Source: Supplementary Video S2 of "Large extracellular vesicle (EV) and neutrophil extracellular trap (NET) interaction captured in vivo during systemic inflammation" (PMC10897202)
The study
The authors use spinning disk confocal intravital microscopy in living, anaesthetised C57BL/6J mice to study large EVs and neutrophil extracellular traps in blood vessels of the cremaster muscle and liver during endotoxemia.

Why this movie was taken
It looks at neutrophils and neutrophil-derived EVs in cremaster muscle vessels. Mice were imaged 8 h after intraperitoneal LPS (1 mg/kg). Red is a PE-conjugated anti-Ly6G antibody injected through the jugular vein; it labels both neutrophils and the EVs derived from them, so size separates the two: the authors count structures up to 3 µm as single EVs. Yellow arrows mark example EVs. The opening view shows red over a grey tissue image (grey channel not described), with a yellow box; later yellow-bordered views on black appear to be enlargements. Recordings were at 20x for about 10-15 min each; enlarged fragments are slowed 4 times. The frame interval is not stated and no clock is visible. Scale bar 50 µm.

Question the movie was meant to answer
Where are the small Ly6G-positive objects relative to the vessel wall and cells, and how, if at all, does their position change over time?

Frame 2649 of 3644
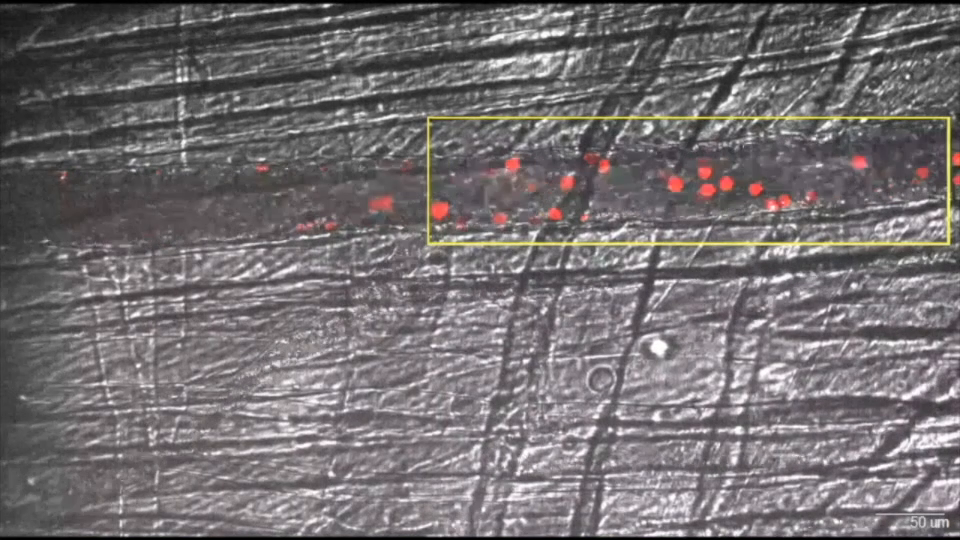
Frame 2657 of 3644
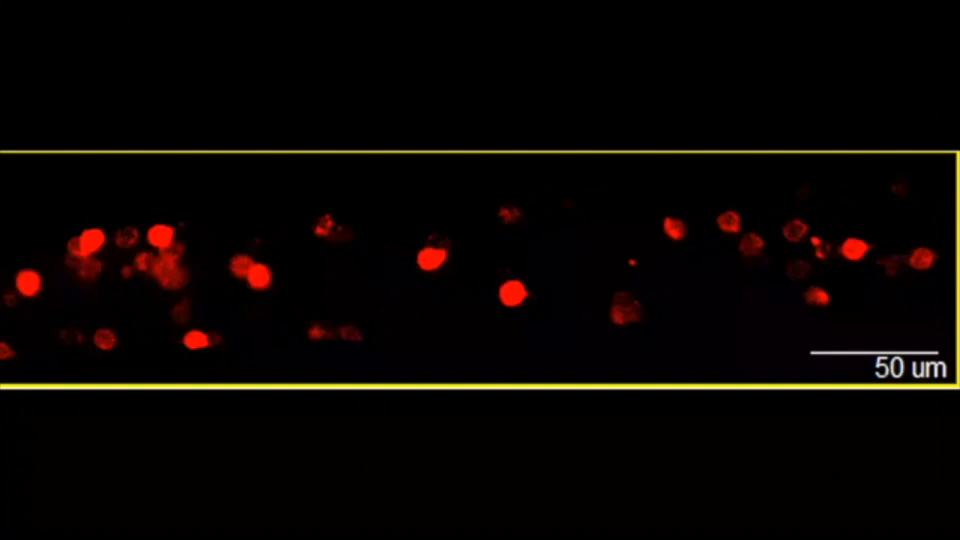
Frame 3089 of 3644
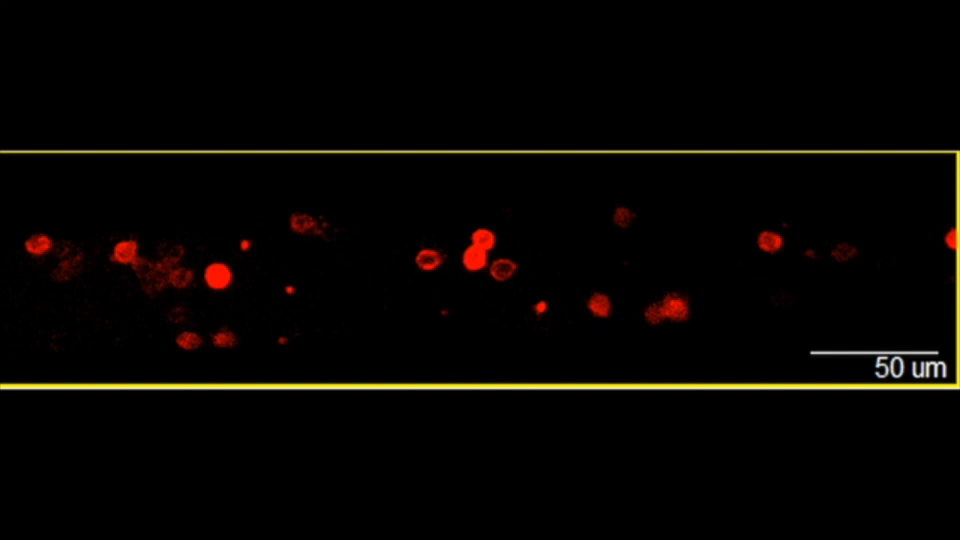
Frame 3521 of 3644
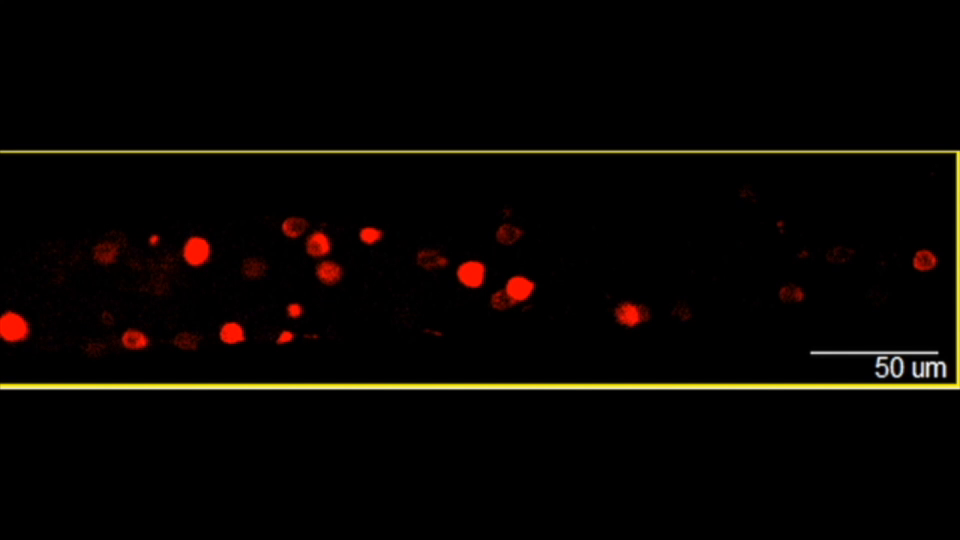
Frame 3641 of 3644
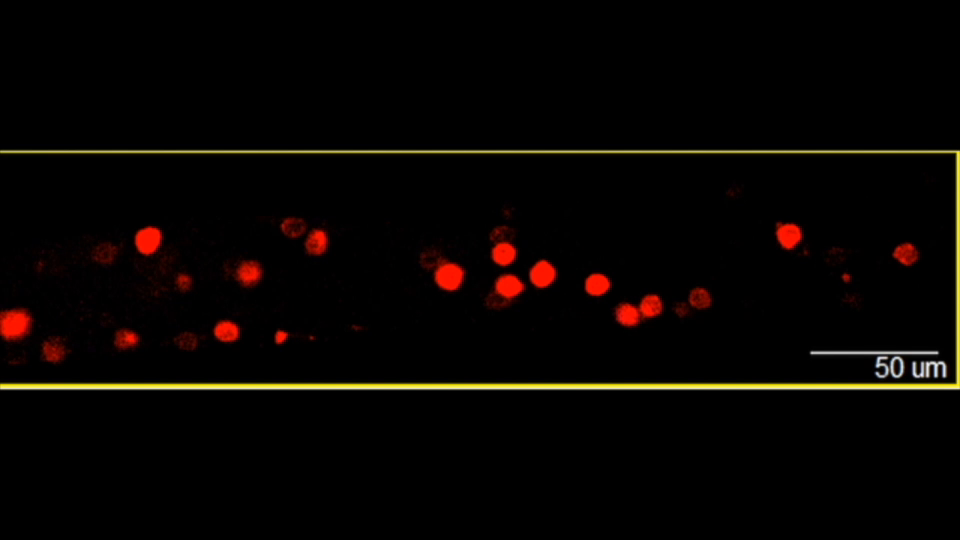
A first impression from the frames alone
Single EVs switch between being held, creeping and travelling, while neutrophils overtake the creeping ones. Seen: some EVs stay put until they fade, others creep a few micrometres or less per image as neutrophils pass, and one probably brakes, rests, slips free, travels 25–45 µm per image and is held again. Established: neutrophils roll and arrest through selectins and integrins. Inference: vesicles carrying that membrane may make the same bonds and so have their own rolling and arrest. A vesicle slower than the rolling cells and stopping at fixed points is hard to explain as free carriage alone.

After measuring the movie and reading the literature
Some neutrophil particles stop, slip and stop again
In one inflamed muscle vessel of a living mouse, three closely followed particles carrying a neutrophil marker braked, sat still or crept, slipped free and were held again while some whole neutrophils went past them; what holds them was not tested.

Three particles followed closely in the third recording brake, rest or creep, slip free and are held again. Mechanism is untested: the movie has no endothelial or platelet label, beads, blockade or clock.

Each enlargement holds about 100 distinct images, and the decoded frames seem to catch nearly all. Particle B arrived with steps up to 18 µm, rested six images, slipped about 7.5 µm twice, rested again and finally stayed within about a pixel, with one candidate at almost every link. C braked, crept, slipped and stopped at steady brightness. D ran 36-38 µm per image, stopped four images, slipped and was held for 30. A only crept, and its identity fails after image 48. These were chosen because they were clear.

How common is it? Ten of 17 moving spots in this recording had a rest and a fast step. The same linker run against the flow gave one such track, so most are not false links. But the strict rest-move-rest test found only 2 of 17 here and none of 20 in the other two recordings, and recording 1 does not beat the control. Tracks broken by missed images lower that count.

Neutrophils did pass the slow particles, about four to six automatic crossings each for A, B and C, mostly 6-40 µm to the side. Vesicles are not slower as a class: step sizes overlap. I had also compared stop-go in neutrophils, but the cell linker gave nearly as many upstream as downstream, so I withdraw that. Adherent outlines drift up to about 5 pixels, which leaves the slips safe but not the slowest creep; fading is probably bleaching.

Intermittent capture is the best physical reading, because a free particle should not rest while cells go by (inference). What captures them is open. With one stop per track, 6 of 14 lay within 3 µm of an earlier adherent cell against 2.9 expected, borderline. Wall-bound platelets, visible in S1, are another candidate.

In liver (S5) one spot arrived, crept and was held, but most stayed put; in S1 marked spots stayed in place. Neither showed the full cycle.

The paper already reports adhering and slowly rolling EVs here. Figures S5 and 2 show no motion. Searches found no stop-go track of single neutrophil vesicles in a mouse venule, though related zebrafish work recalled from memory was not reachable. I score this as a real, small extension.

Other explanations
1. Capture or snagging on adherent neutrophils, platelets or debris, not the particle's own bonds to endothelium: about 25% as the main cause. For: after keeping one stop per track and rejecting pre-existing signal, 6 of 14 stops lay within 3 µm of an earlier adherent cell against 2.9 expected, p about 0.05, borderline. A looser version gave 13 of 24 but repeated tracks. Platelets sit along the wall in S1 and are unlabelled in S2. Against: 8 of 14 stops were not near a cell, and the last holds of B and D were about 15 µm away.
2. Different objects joined: about 5% for B and C, 15% for D's first jumps, likely for A after image 48.
3. Slow near-wall free flow: about 5%; particles fully rest while cells pass.
4. Drift or display artefact: about 3% for the slips; larger for the slowest creep.
5. The particles are cell fragments, tethers or antibody clumps, not vesicles: about 20%, may coexist with any of the above; identity is Ly6G and size only, and apparent size of about 2-4 µm straddles the paper's 3 µm limit.

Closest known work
Nearest opened: PMC10897202 (source). Same movie; reports adhering and rolling EVs as categories. Left as new: switching between states in single particles and cells passing held ones.
PMC8384253 (opened by word search only; no match for rolling, arrest, adher or vessel wall): by its abstract, in vivo tracking of endogenous EVs in zebrafish. Different species and EVs.
PMC5607152 (not opened, abstract opening only): review; EVs come to rest on endothelium, thought to adhere through PSGL-1 and phosphatidylserine. Same proposed mechanism.
PMC6825169 (not opened, abstract opening only): EV integrins in platelet adhesion under flow in rat cerebral arteries.
From memory, not found here: zebrafish tumour EVs rolling and arresting on endothelium. A lead, not a test.

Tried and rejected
Rejected: vesicles slower than cells as a class (overlap); automatic neutrophil stop-go comparison (upstream control nearly equal, 11 v 14); first stop-site test (objects counted as their own neighbours); second version (repeated tracks) replaced by one stop per track (borderline). The conservative linker missed fast moves. A after image 48 dropped. Speeds in µm/s not attempted, interval unknown.

